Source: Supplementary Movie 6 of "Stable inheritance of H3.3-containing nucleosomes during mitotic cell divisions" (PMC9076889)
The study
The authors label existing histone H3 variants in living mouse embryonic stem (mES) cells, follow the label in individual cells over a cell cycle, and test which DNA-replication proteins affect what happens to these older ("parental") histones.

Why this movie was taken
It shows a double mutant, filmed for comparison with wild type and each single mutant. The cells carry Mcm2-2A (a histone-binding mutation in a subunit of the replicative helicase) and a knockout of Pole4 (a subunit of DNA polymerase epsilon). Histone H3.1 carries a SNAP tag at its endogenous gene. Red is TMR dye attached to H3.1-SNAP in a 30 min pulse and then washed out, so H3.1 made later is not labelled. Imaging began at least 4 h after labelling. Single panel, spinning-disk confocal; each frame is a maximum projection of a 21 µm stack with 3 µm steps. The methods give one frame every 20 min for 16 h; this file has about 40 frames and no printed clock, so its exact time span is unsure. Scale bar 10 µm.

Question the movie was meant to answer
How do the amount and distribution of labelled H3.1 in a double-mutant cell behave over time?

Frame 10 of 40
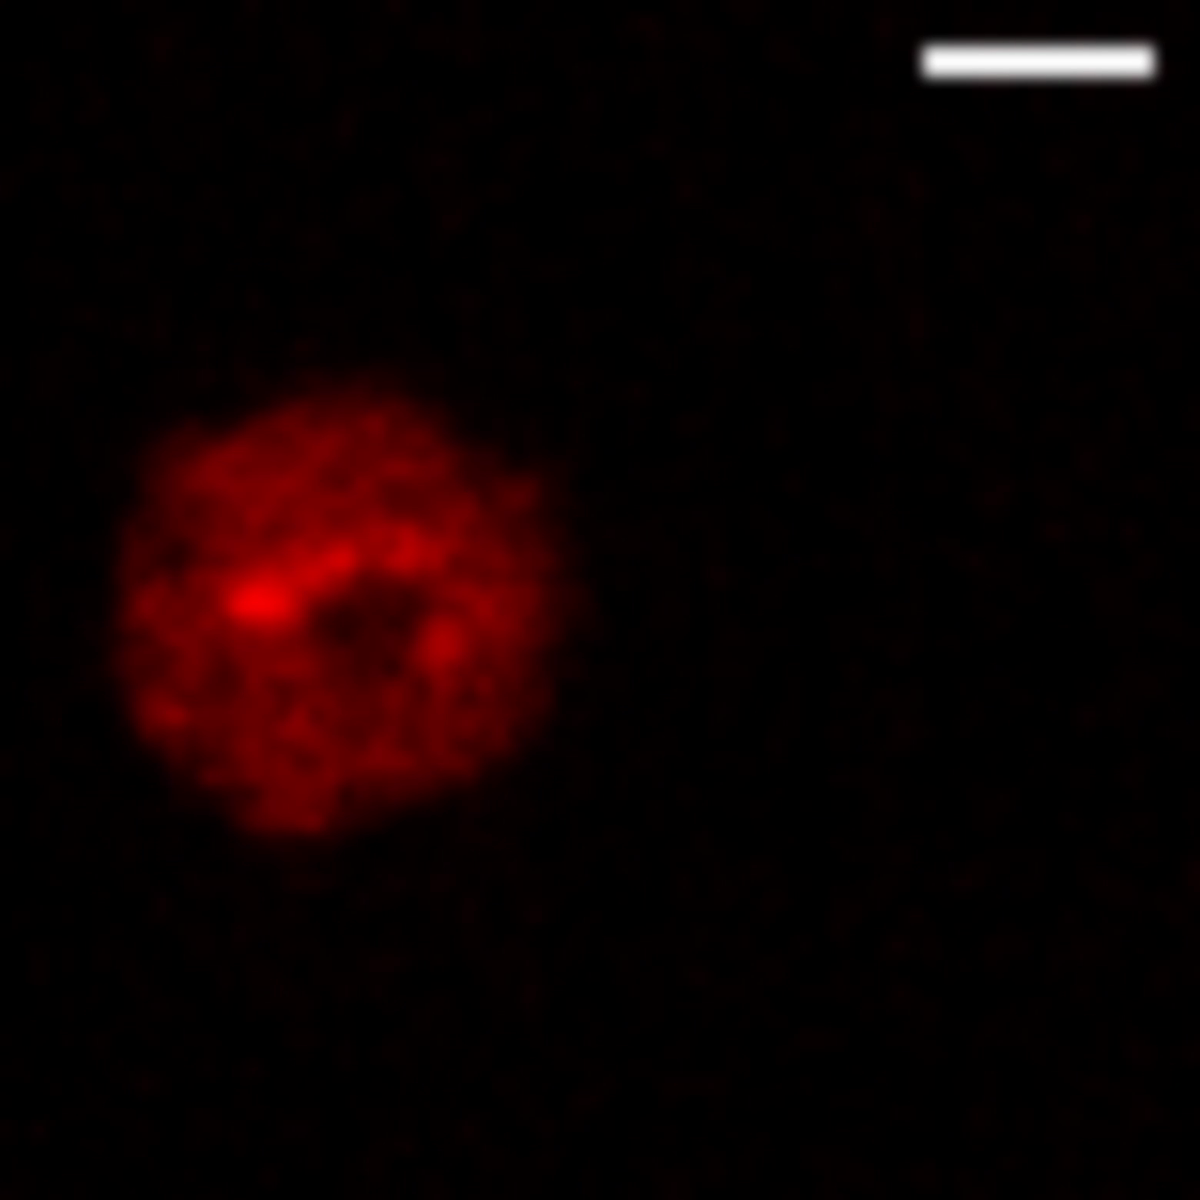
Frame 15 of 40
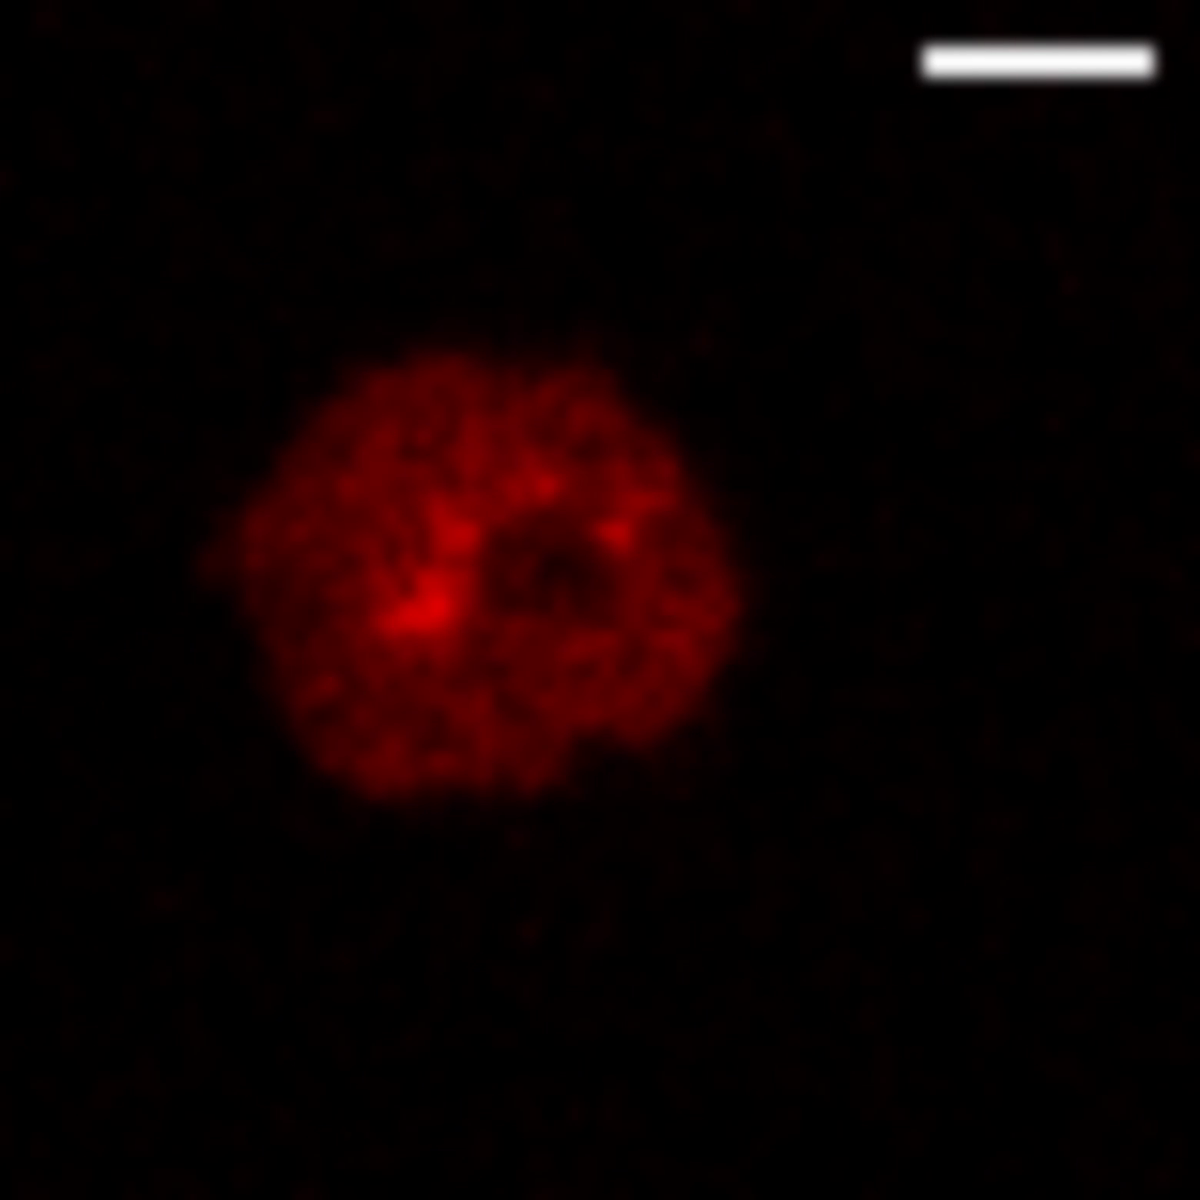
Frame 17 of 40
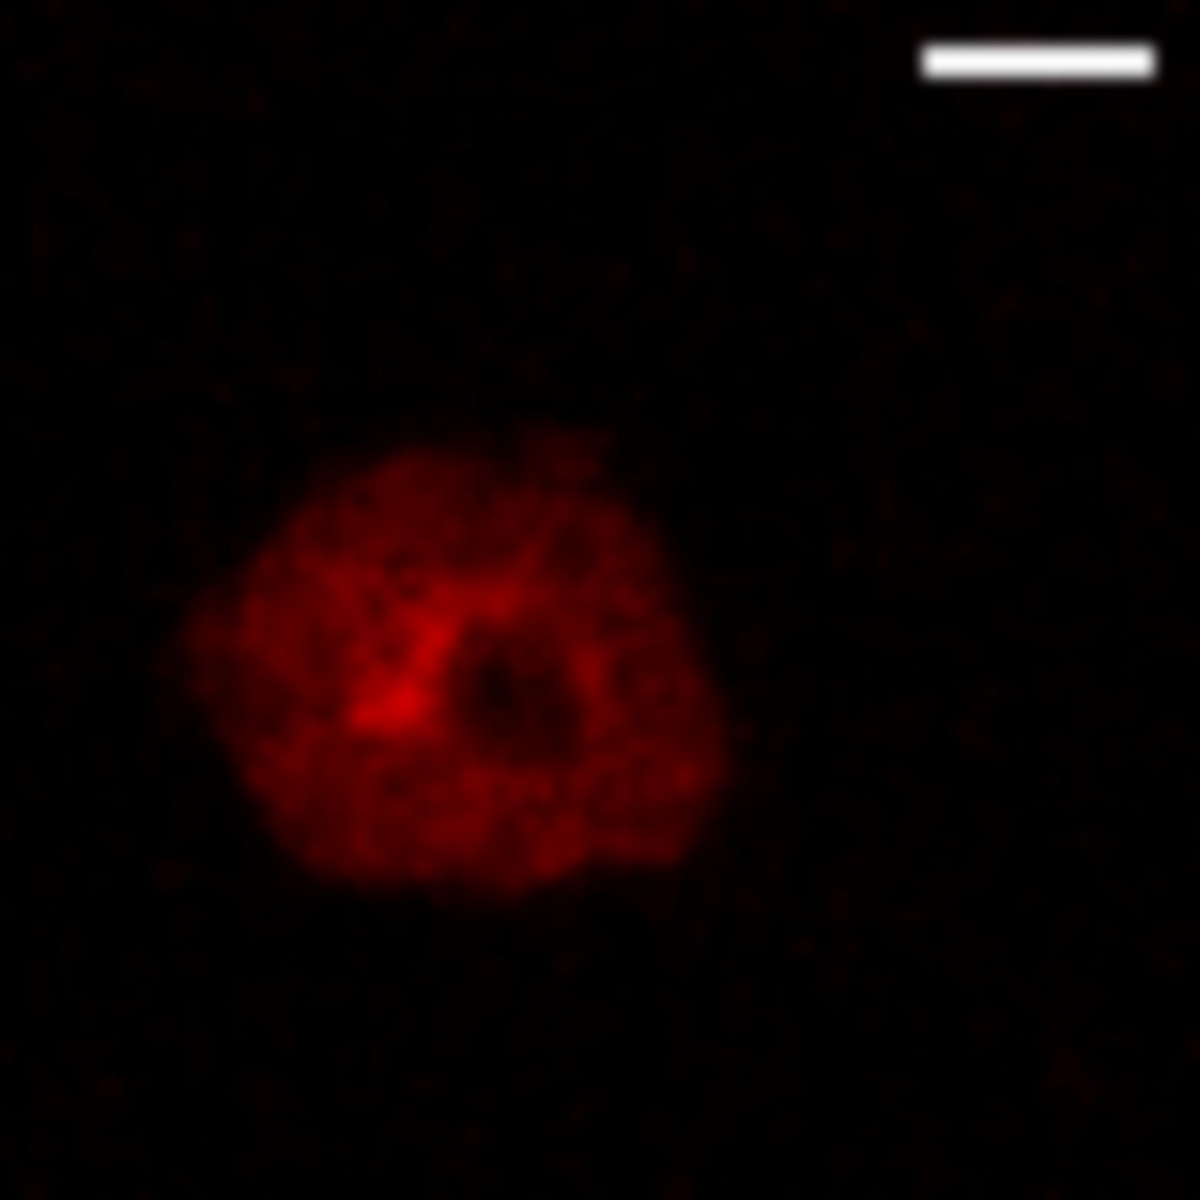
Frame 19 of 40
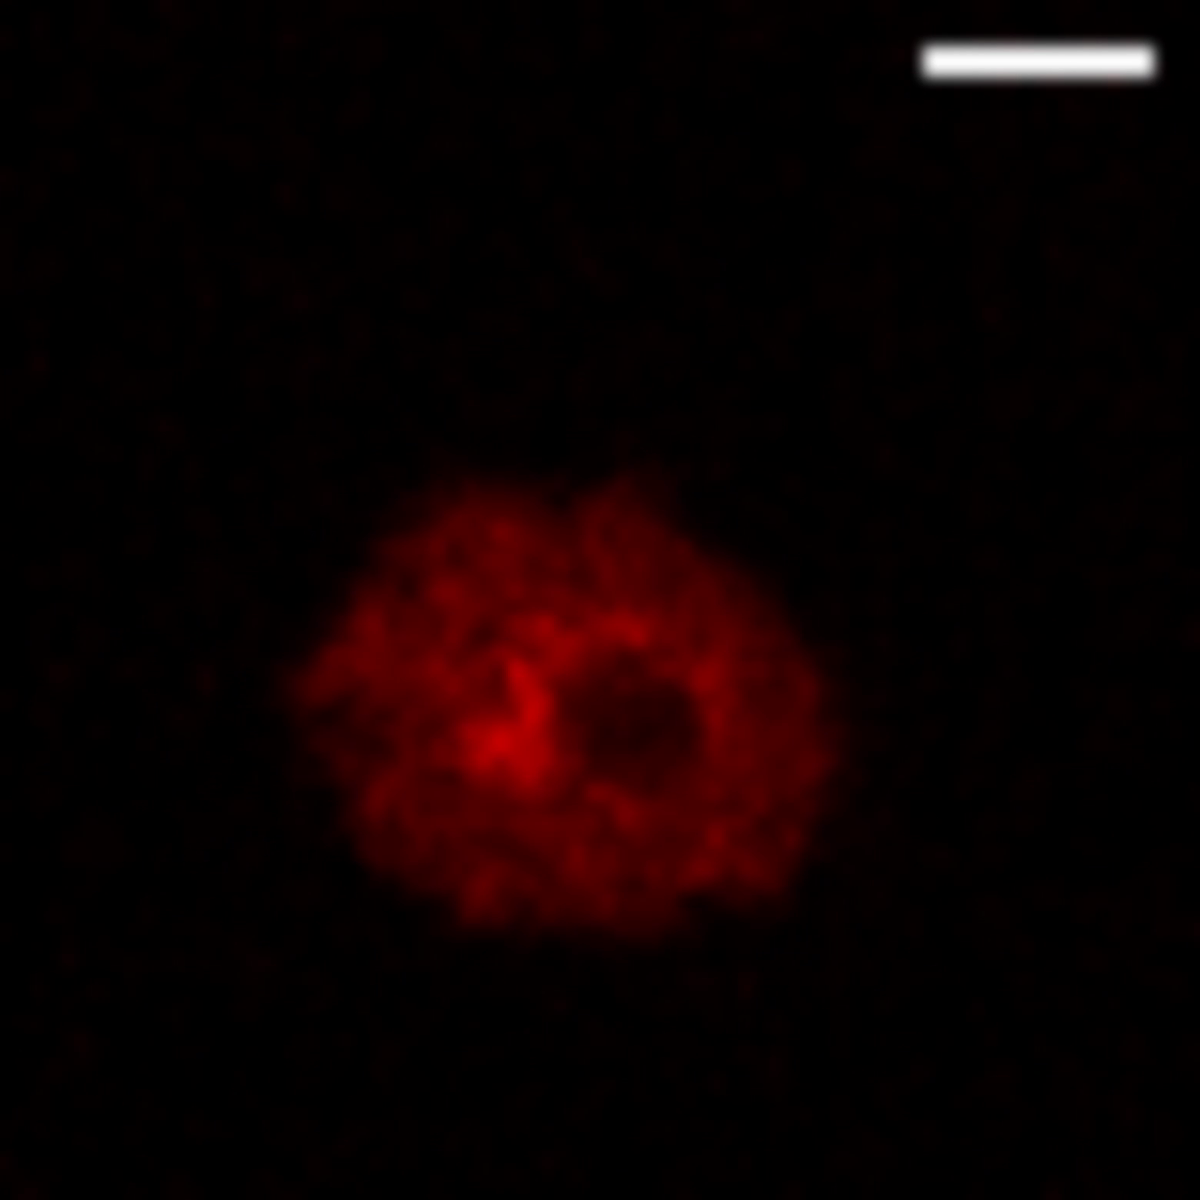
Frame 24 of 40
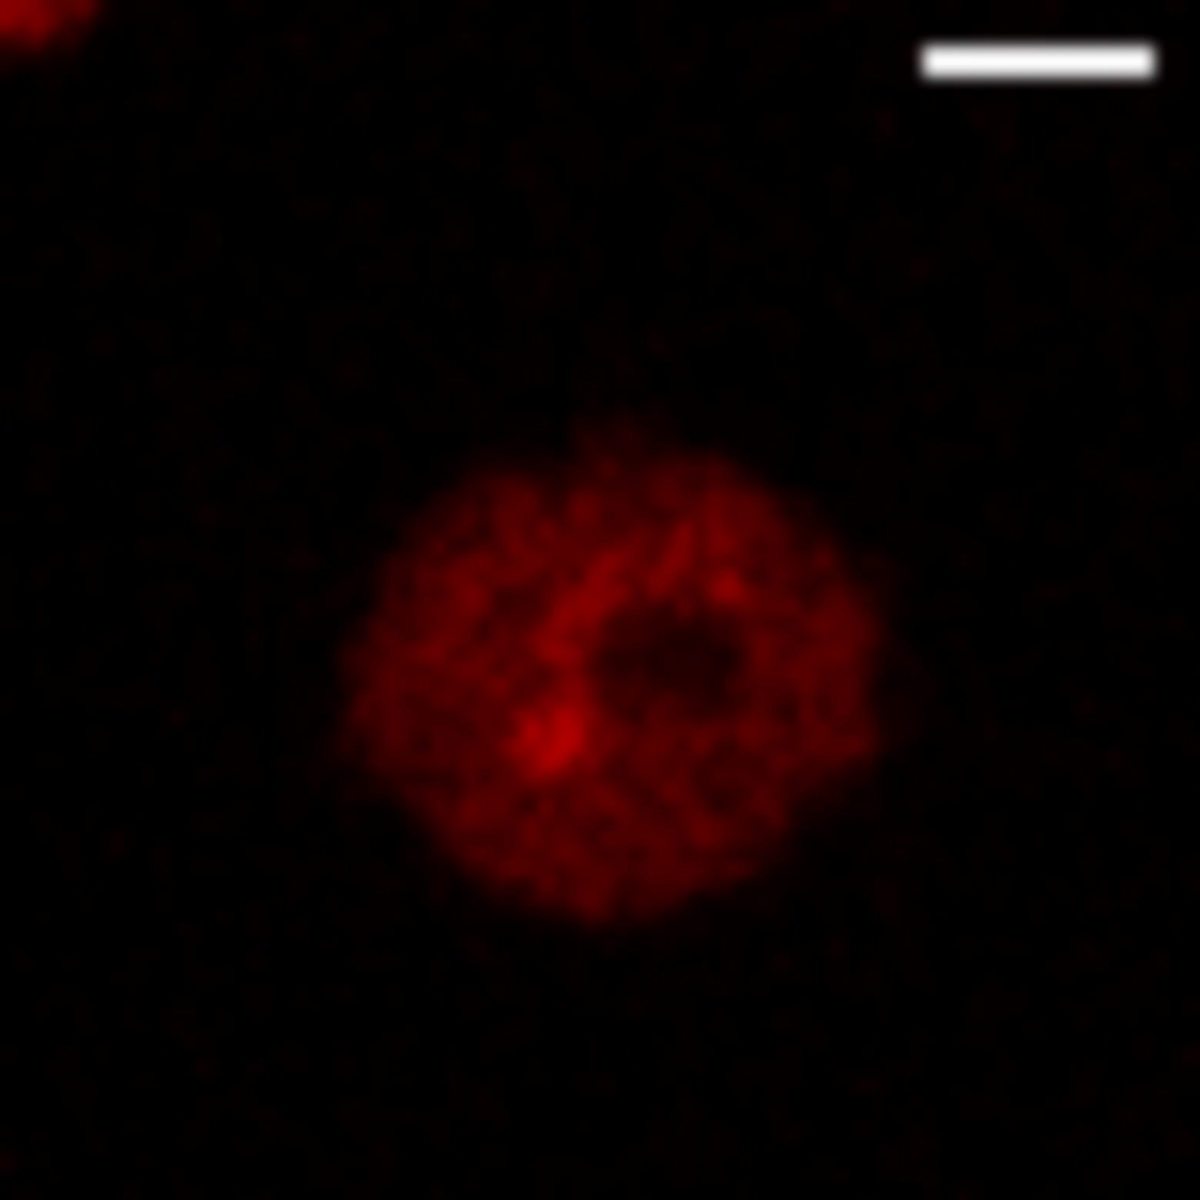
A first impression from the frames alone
Old H3.1 stays level early, then declines slowly instead of dropping in one step. From the measurements in the notes, the summed TMR-H3.1 is flat to frame 10 and then falls gradually to about 86% of the start by frame 36, although the dips and recoveries in brightness follow nuclear spreading. The two daughters, with quite different geometry, still sum to roughly 85-90% of the start, which makes projection geometry a less complete explanation. TMR cannot be replenished on new H3.1. A flat phase followed by a decline could be G1 followed by parental histone loss at forks during S phase, when both the Mcm2 and Pole4 routes are impaired. Constant bleaching would be expected to start at frame 1. The onset is not sharp, S phase was not marked, and one cell cannot show an excess over the single mutants.

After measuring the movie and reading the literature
Old histone label falls slowly in double mutant
In this one double-mutant cell the summed old-histone label drifts down by roughly a tenth before division, a loss the paper already reports as an average over many cells, but the movie cannot show whether the fall begins with DNA replication or how much of it is real loss.

What cannot be tested comes first. This is one cell, shown as maximum projections, with no S-phase marker, replication-arrested control or bleaching control. Timing and cause are therefore open.

The dye marks only H3.1 present at labelling, so a true fall in its total means loss or bleaching. Re-measured, the total is level over frames 1-10 (SD 1.2%), then drifts to 0.90 at frame 34 and 0.87 at frame 36, whatever the mask. The slow decline is confirmed. The plateau is not: allowing for frame-to-frame correlation, a straight decline produces as strong a bend in 6-16% of simulations.

Across movies, late-interphase label falls in 4 of 4 mutant cells (0.87-0.93, including this one) and in 0 of 2 wild-type H3.1 cells, although those nuclei grow as much or more in area. This agrees with the published averages of about 0.95 in the double and single mutants. The paper found no excess loss in the double mutant.

Several measurements go against reading the curve as loss. The total rises from 0.873 to 0.947 just after division, in unsaturated frames, although washed-out dye cannot return. An H3.3 double-mutant cell goes from 0.87 to 1.01 and 0.96. Pole4 KO does not rebound, so reversal is 2 of 3 scorable mutant cells. Later daughter sums of 0.88 and 0.87 might look like lasting loss, but one of two wild-type cells, flat throughout interphase, also has daughters totalling only 0.91. Maximum projections of 3 µm steps thus carry errors as large as the effect in any single cell.

The proposed timing is not supported either. The paper's double-mutant row, apparently this cell, begins at G1/S 12 h before mitosis, and geminin gives 11.6 h on average. In the geminin-marked H3.3 double mutant, the bend comes at frame 22, some 5-6 h after geminin appears. Bends in the single mutants fall at frames 28 and 21, so an onset near frame 8-10 repeats in 0 of 3 other mutant cells. The published spread in S-phase entry still leaves a late G1 possible in this unmarked cell.

I conclude that the average loss is already in the source paper (Fig 2, Supplementary Fig 3; H3.3 in Fig 3 and Supplementary Figs 5-6). A later study of combined POLE4 and MCM2 disruption reports parental histone loss by sequencing. The frame-by-frame curve is unplotted in the figures I viewed, but unresolved here. Summed z-stacks with an S-phase marker in many cells would decide it.

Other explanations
(1) Wholly nuclear thickening/rounding under maximum projection: about 30%. For: reversal after division in 2 of 3 scorable mutant cells; isotropic growth of 1.45x in area would itself lower a projection sum to about 0.83 (inference). Against: 2 of 2 wild-type cells stay flat despite greater growth; Pole4 KO does not rebound (11.76, 11.11, 11.62 after 12.12); published averages differ by genotype. (2) Photobleaching or session differences: about 15%. For: authors attribute the small wild-type G1/S-to-daughter deficit to bleaching; illumination across sessions cannot be checked. Against: 2 of 2 wild-type cells flat through interphase. (3) G1 plateau, then fork loss starting at S entry, as first proposed: about 5%. Against: the paper labels the -12 h image of its double-mutant row (about frame 1 here) G1/S, with 11.6 h mean from G1/S to mitosis; geminin rises by frames 3-7 in the H3.3 double mutant but its label bends only at frame 22 (interval 20.5-24.5), about 5-6 h later. That is 1 cell, other variant, other dye. For: Fig 4b's spread allows a later S entry in this unmarked cell. (4) Saturation or threshold: rejected for interphase.

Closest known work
PMC9076889 (source, opened): same genotype, label and endpoint loss; differs in giving three time points, not a curve. PMC11837984 (passages opened; 2025): POLE4 depletion with MCM2-2A in mES cells causes loss of parental histones in replication with some released to the soluble pool; sequencing and blots, no live single-cell tracking, and MS saw no change in bulk old/new histone levels. Abstract only: PMC10484787 (MCM2-2A), PMC6179962 (POLE3-POLE4 chaperone). HeLa SNAP studies of loss beyond dilution are cited in the source, not opened. What is left as new: only an unresolved single-cell time course.

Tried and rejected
Mask threshold and margin: no effect. Saturation: excludes frame 37 only. Line, hinge, quadratic and AR(1) null: hinge not secure. Frame-wise sum versus area correlation 0.38 here and -0.04 to 0.53 elsewhere. Geminin movie as S-phase clock: onset does not match S entry in that one cell. Daughter sums as proof of loss: rejected after wild-type movie 1 daughters also fell to about 0.91. Mcm2-2A daughters: not measurable; its corrupt frame 28 excluded. No neighbour stays in view for a bleaching control.

